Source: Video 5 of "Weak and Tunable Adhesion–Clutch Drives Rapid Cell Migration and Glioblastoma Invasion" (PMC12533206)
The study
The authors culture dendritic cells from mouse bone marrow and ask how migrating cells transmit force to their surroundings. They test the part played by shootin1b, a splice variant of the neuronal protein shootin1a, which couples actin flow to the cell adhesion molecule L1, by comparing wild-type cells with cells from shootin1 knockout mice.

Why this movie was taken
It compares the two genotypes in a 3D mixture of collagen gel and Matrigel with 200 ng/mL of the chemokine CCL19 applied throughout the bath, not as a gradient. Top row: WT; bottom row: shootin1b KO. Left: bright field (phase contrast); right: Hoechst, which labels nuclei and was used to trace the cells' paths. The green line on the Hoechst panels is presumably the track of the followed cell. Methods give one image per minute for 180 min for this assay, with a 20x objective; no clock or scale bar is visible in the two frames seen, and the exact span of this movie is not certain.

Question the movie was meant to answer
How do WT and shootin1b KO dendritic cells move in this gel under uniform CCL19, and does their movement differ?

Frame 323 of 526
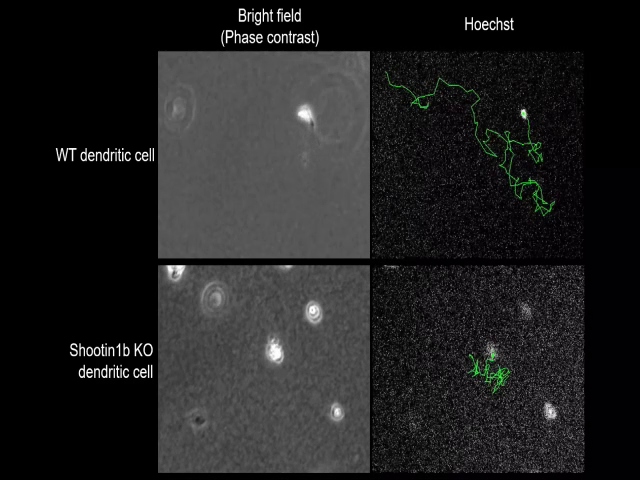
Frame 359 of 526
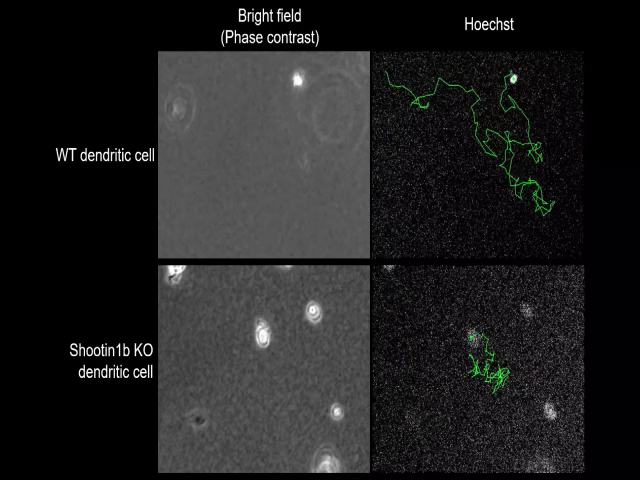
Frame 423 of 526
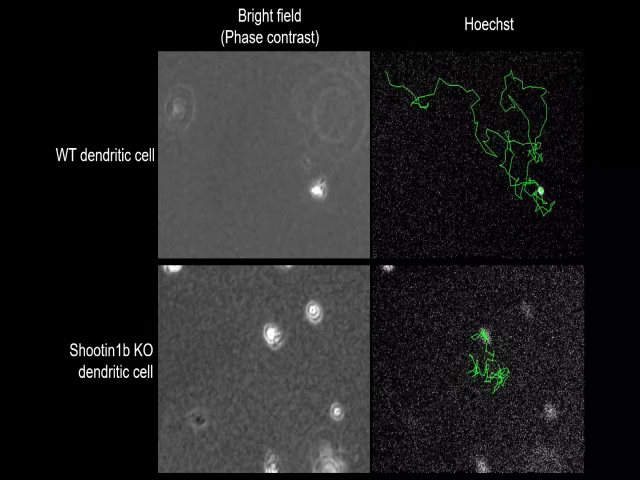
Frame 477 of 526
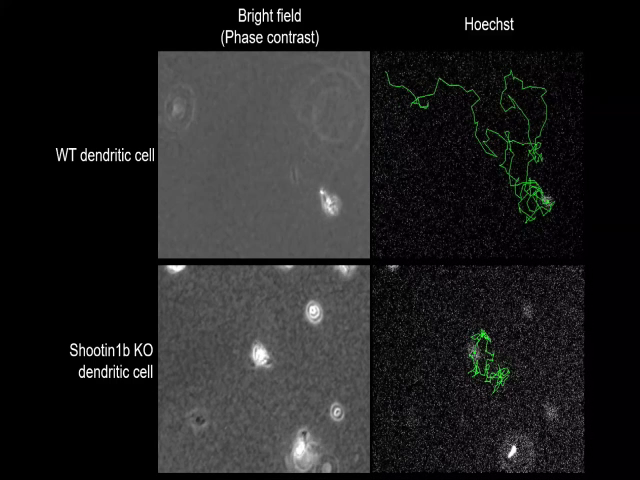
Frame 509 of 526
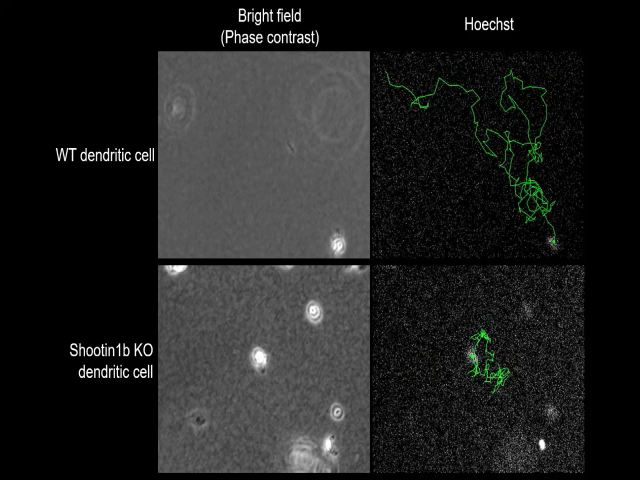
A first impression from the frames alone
The shed tail fragment moves after the parent cell, then moves back past its old place, possibly a natural force probe. Seen: the fragment stays put for most of the movie, follows the cell by about two nuclear lengths when the cell circles nearby, with a faint strand between them, then moves the other way. Inference: the cell re-engaged its own remnant, or fibres attached to it, and loaded them elastically. The backward movement would then be recoil after release. This would be a force readout inside a movie that otherwise shows only paths. A local matrix shift or focus change remains possible.

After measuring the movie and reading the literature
Piece left by immune cell later moves
In one movie of one crawling immune cell, a small body that appears where the cell's tail pulled away stays nearly still for over an hour and a half, then moves down and back up past its old place; the movement is real, but whether it crawls by itself, is carried, or is pulled and released cannot be decided from these images.

The tests that would decide the cause could not be run: nothing labels the membrane, the actin or the gel at the fragment's depth. What follows rests on one fragment of one cell.

A small body appears where this wild-type dendritic cell's tail retracts at frames 144-152. It stays within about 8 pixels of one spot for roughly 100 minutes while the cell wanders away and back. Then it moves 21 pixels down and left, pauses, creeps back about 6 pixels, and runs up and left to about 19 pixels beyond its old position, where the recording stops. Background rings move at most 0.35 pixel and the drift test recovers injected shifts. Video 2 shows the same event because it reuses this cell. The movement is therefore real; the strand between piece and cell was not confirmed.

The recoil reading fits part of it. Piece and cell go down together, some displacement is given back as the cell returns, and the last run is away from the cell. But motion is 30-40 degrees off the line to the cell, the return accelerates for minutes, and it passes its resting place by a wide margin. Displacement and cell distance correlate with opposite sign in different periods. It cannot serve as a force readout.

A small crawling fragment would explain the cell-like speeds, 3-7 pixels per minute against the parent's 5.1, and the opposite headings in the last run. No nuclear stain is seen to frame 476; during the fast run the reading is too noisy to say. The piece is elongated along its travel, but it was nearly vertical at rest as well, so this counts for little. I give this reading about 35 percent, passive carriage by local gel or an unseen neighbour 30, and tether and recoil 22.

Against generality, two other small bodies beside another wild-type cell, at 20 ng/mL, stayed almost still: one of three moved. The cell also covers the piece at frames 402-410 and leaves a tail there, so the moving body may be a new or renewed one.

The nearest paper I opened, PMC7265309, reports dendritic cells breaking into motile pieces after microtubule or Lfc loss, but not in its controls. What would be new is an untreated cell and a long rest before movement, and neither self-movement nor a role of the contact is shown. The source paper's passages, legends and Figure 1 do not mention it; Figure S1, which shows this experiment, could not be displayed.

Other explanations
B) Passive carriage by local gel movement, or by an unseen cell or protrusion in another plane, about 0.3. For: a second WT cell is out of focus at the top earlier; the fragment's optics change, so depth moves. Against: no second body seen beside it at 476-490. The rings move at most 0.35 px but lie at other depths, so local gel movement is untested. A) Tether or fibres loaded by the cell, then recoil (first reader), about 0.22. For: at 432-447 both move down and displacement toward the cell reaches 18 px, correlating +0.68 with cell distance; frames 447-476 also give +0.53, and the fragment does creep back by about 6 px while the cell returns; the later move is away from the cell. Against: motion 30-40 deg off the cell direction; only about 6 of 21 px is released as the cell comes close; the return accelerates for minutes, though one image per minute cannot show a fast snap; it passes its rest place by about 19 px; correlation is -0.99 at 476-490; no repeatable strand. C) Tip of a protrusion or thin part of an out-of-focus cell, about 0.1: no membrane label to exclude it; against, a compact isolated body for about 100 min. D) Stage drift or compression, about 0.03: lateral drift excluded by checks and the second encoding; a focal change at the fragment is not excluded.

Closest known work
Nearest, opened (passages): PMC7265309. Same: dendritic cells under CCL19 lose coherence, fragment in collagen gel after nocodazole, and rupture into 'motile pieces' or 'migratory cytoplasts' in path-choice devices. Differs: its legends report rupture in those devices only in drug-treated or Lfc-/- cells, not in controls. What is left as new, if the motile reading is right: one untreated WT cell in gel, and a piece that rests about 100 min before moving. PMC6414652, opened (passages): fibroblast matrix stretch and sudden recoil, closest to the first reader's reading; fibres and beads were imaged there. Abstract only: PMC13419584 (motile anuclear neutrophil cytoplasts), PMC4552846 (anucleate leukocyte fragments bleb). Ten searches at most were allowed and the searches cover titles and abstracts only; none returned a resting shed piece that later moves.

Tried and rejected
First automatic tracker locked on to the cell's halo; replaced by one with the cell masked and run both ways. Strand profile test found no repeatable strand. Displacement against cell distance changes sign by epoch (-0.50, -0.67, +0.68, +0.53, -0.99), so it is no force readout. Velocity correlation of fragment and cell in y, -0.32, comes from 14 overlapping windows of one event and pools a run with the cell and a run against it, so I do not lean on it. Axis alignment was demoted after noting the near-vertical axis at rest. Grey-value Hoechst was contaminated by the green track, repeated in red. No conversion to micrometres: no scale bar is readable.

